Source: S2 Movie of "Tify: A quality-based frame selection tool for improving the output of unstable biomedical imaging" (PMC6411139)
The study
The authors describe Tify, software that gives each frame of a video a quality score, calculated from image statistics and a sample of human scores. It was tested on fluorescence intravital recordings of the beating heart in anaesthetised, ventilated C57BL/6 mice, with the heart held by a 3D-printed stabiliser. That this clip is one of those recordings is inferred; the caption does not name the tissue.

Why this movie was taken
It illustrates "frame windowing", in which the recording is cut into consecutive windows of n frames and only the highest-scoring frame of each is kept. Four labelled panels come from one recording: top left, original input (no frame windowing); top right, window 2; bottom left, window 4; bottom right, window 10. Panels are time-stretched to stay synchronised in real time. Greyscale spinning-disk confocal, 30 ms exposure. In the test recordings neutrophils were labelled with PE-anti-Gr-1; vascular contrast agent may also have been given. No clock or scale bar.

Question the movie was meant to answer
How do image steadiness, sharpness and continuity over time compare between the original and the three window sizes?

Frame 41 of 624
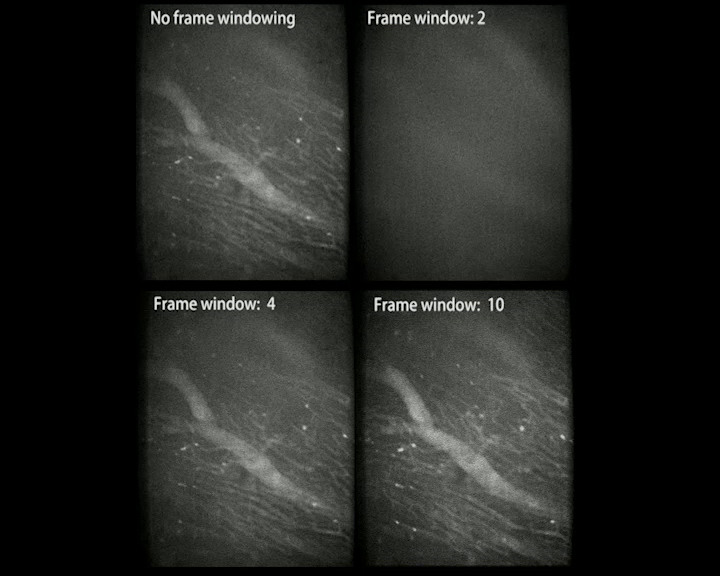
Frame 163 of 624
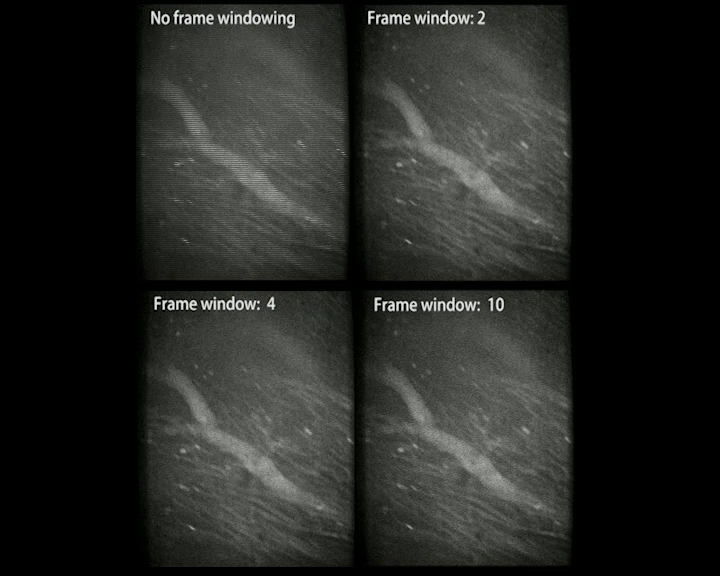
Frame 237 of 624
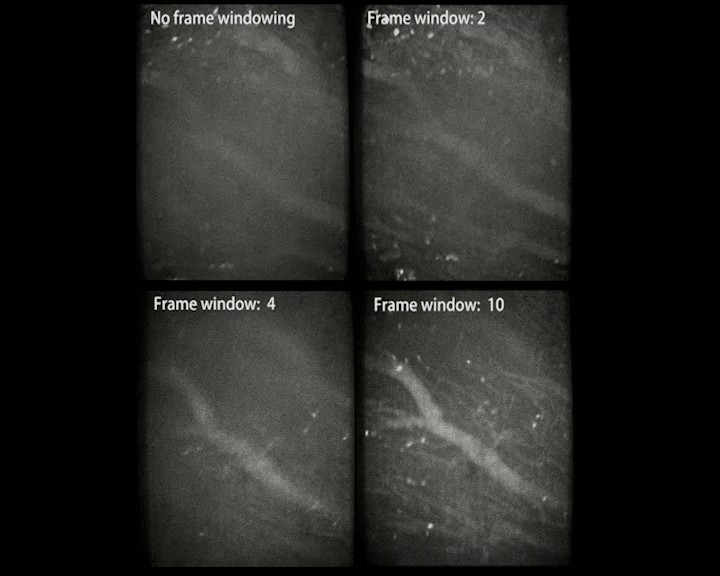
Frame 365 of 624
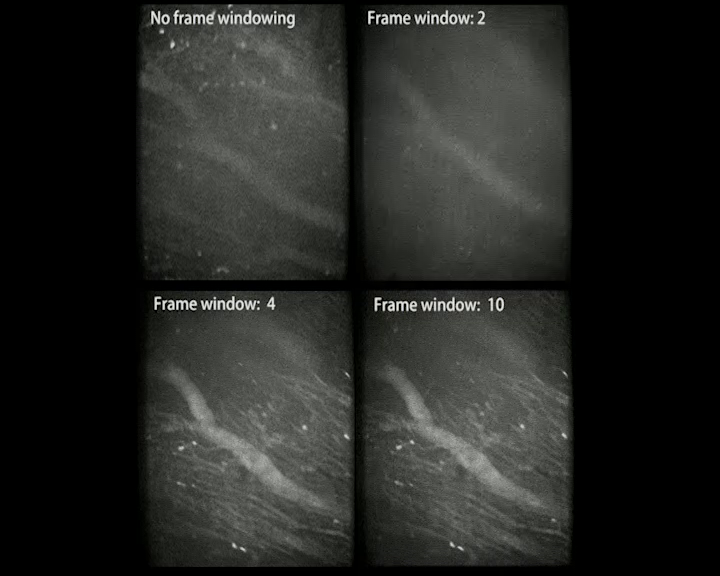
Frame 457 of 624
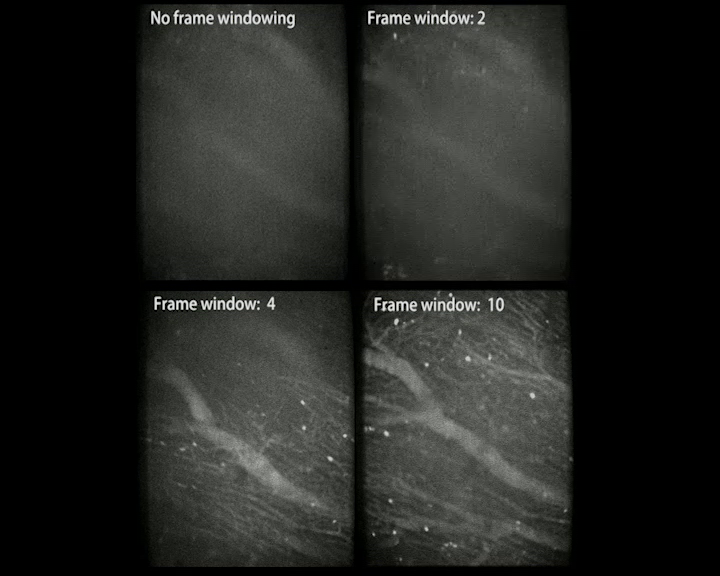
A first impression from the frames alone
Two labelled cells travel one after the other along the same vessel margin, perhaps too fast for ordinary rolling. The frames show one compact cell moving stepwise along the margin to the branch point (about 256-293) and a second following (about 293-343), while neighbouring cells hold still. The rate is roughly a tenth of a vessel width per exposure. The lumen looks about four to five labelled-cell diameters wide, so if a neutrophil is 8-10 µm and exposures are continuous at 30 ms, the speed is on the order of 100 µm/s or more. That is fast for selectin-mediated rolling, so it may be fast or intermittent rolling, or slow near-wall flow. Movement toward the confluence supports the vessel being a vein. Reuse of one margin suggests a shared lane, perhaps fed by a fine tributary at the upper end.

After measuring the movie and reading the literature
Two heart cells follow one hairpin path
In one recording of a beating mouse heart, two fluorescent cells, probably white blood cells, travelled one behind the other around the same hairpin-shaped path beside a larger vessel, which fits passage through a tiny neighbouring vessel better than rolling along the larger vessel's wall.

Limits first. This is two cells in one recording, linked by hand across blurred gaps of up to 12 source frames. The wall of the proposed channel is not resolved, there is no scale or frame interval, and no flow or selectin test is possible. The other movie is the same recording: 9 of 9 track frames match at the same frame number.

The movement is real. After registration to the wide vessel, both cells advance along its right margin, A between movie frames 217 and 299 and B between 281 and 345, while a fixed neighbour stays within about 1 px.

Traced backwards, neither cell starts at the vessel. Both first move slowly up and left, opposite to their later direction, at about 0.83 px per source frame. They turn at the same place near the upper end and return along the margin at 1.6 (A) and 2.3 (B) px per frame. B repeats A's path about 24 frames later, 3.7 px apart on average.

A cell rolling inside the wide vessel should lie within its bright lumen. In 14 of 14 margin positions the cell centres lie outside the lumen edge, whether the edge is set at 25, 50 or 75% of the lumen signal. The same measurement places 6 of 7 lumen spots inside. The simplest account is a narrow hairpin microvessel beside the wide one. The reader's shared lane is supported; the lane being the large vessel's own margin is not. A lumen that widens out of the optical section keeps wall rolling possible, at about one in eight.

Several results cut the other way. The cells speed up two- to three-fold after the turn and then differ from each other, as entry into a wider vessel might produce. Their margin speed, about a seventh of the 14 px streaks seen in the lumen (n=2), is compatible with rolling. A third cell reaches the upper end by another route. An inward step, suggesting drainage near the branch point, appears in only 1 of 2 cells and vanishes at the strictest threshold.

If frames are 30-33 ms apart, which the focus rhythm suggests but does not prove, speeds are very roughly 50 then 100 micrometres/s.

The source paper's five figures and text do not report cell tracks. The same laboratory describes neutrophil passage, retention and patrolling in cardiac capillaries (PMC6803816). What is added is one well-resolved example of a known kind of transit.

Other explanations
1. Rolling on the wide vessel's inner wall, fed by a tributary at its upper end: about 13%. For: steady travel along the margin, speed-up after the turn, speed about a seventh of the lumen streak length. Against: 14 of 14 positions outside the lumen edge with a working control. Untested: lumen width out of the section; selectin blockade.
2. Near-wall free flow in the wide vessel: about 5%. Against: same edge result; lumen cells streak 14-14.5 px per exposure (n=2).
3. Different cells entering focus in turn, or registration drift: about 4%. For: hand-linking and gaps of up to 12 frames. Against: near-monotonic advance, fixed neighbour stable to about 1 px, and the same path in 2 of 2 cells.
4. Display or frame-selection artefact: under 1%. It is in the unwindowed panel and in S1.

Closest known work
Nearest: PMC6803816 (passages opened): same laboratory, camera and label; free-flowing neutrophils, retention mainly in cardiac capillaries, and some 'patrolling' short lengths of capillary. Left as new: only the frame-by-frame shared hairpin path of two cells.
PMC6901937 (passages opened): review; leukocyte rolling in cardiac capillaries, crawling in large coronary veins. No such track in the passages.
PMC7010807 (passages opened): free-running imaging of rolling and crawling leukocytes in mouse heart.
PMC6207786 (passages opened): beating rat heart, 15 frames/s, leukocyte velocity by tracking across frames.
PMC11367956 (passages opened): mouse heart, neutrophils mean 1.66 mm/s (n=2), red cells 9.22 mm/s (n=3); much faster than here.
PMC4396399 (passages opened): P-selectin-dependent rolling in cremaster venules near 30 micrometres, centreline 1.4-2.2 mm/s; not heart.

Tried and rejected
S1 as an independent repeat: rejected, same recording. Whole-movie matching of S1 to S2: failed for most frames, replaced by same-frame correlation. Oriented Gaussian fit of the k70 streak locked onto another cell; line profile used. Comparison of margin speed with streak length: compatible with rolling, so it does not favour the chosen reading. Pixel stretch from spot shape: y/x ratio 1.04 does not establish 1.33, so micrometre speeds are order-of-magnitude. Claim that both cells drain into the wide vessel: narrowed, seen in 1 of 2 and threshold-dependent. Third cell C: seen, not tracked further, and not on the same first limb.

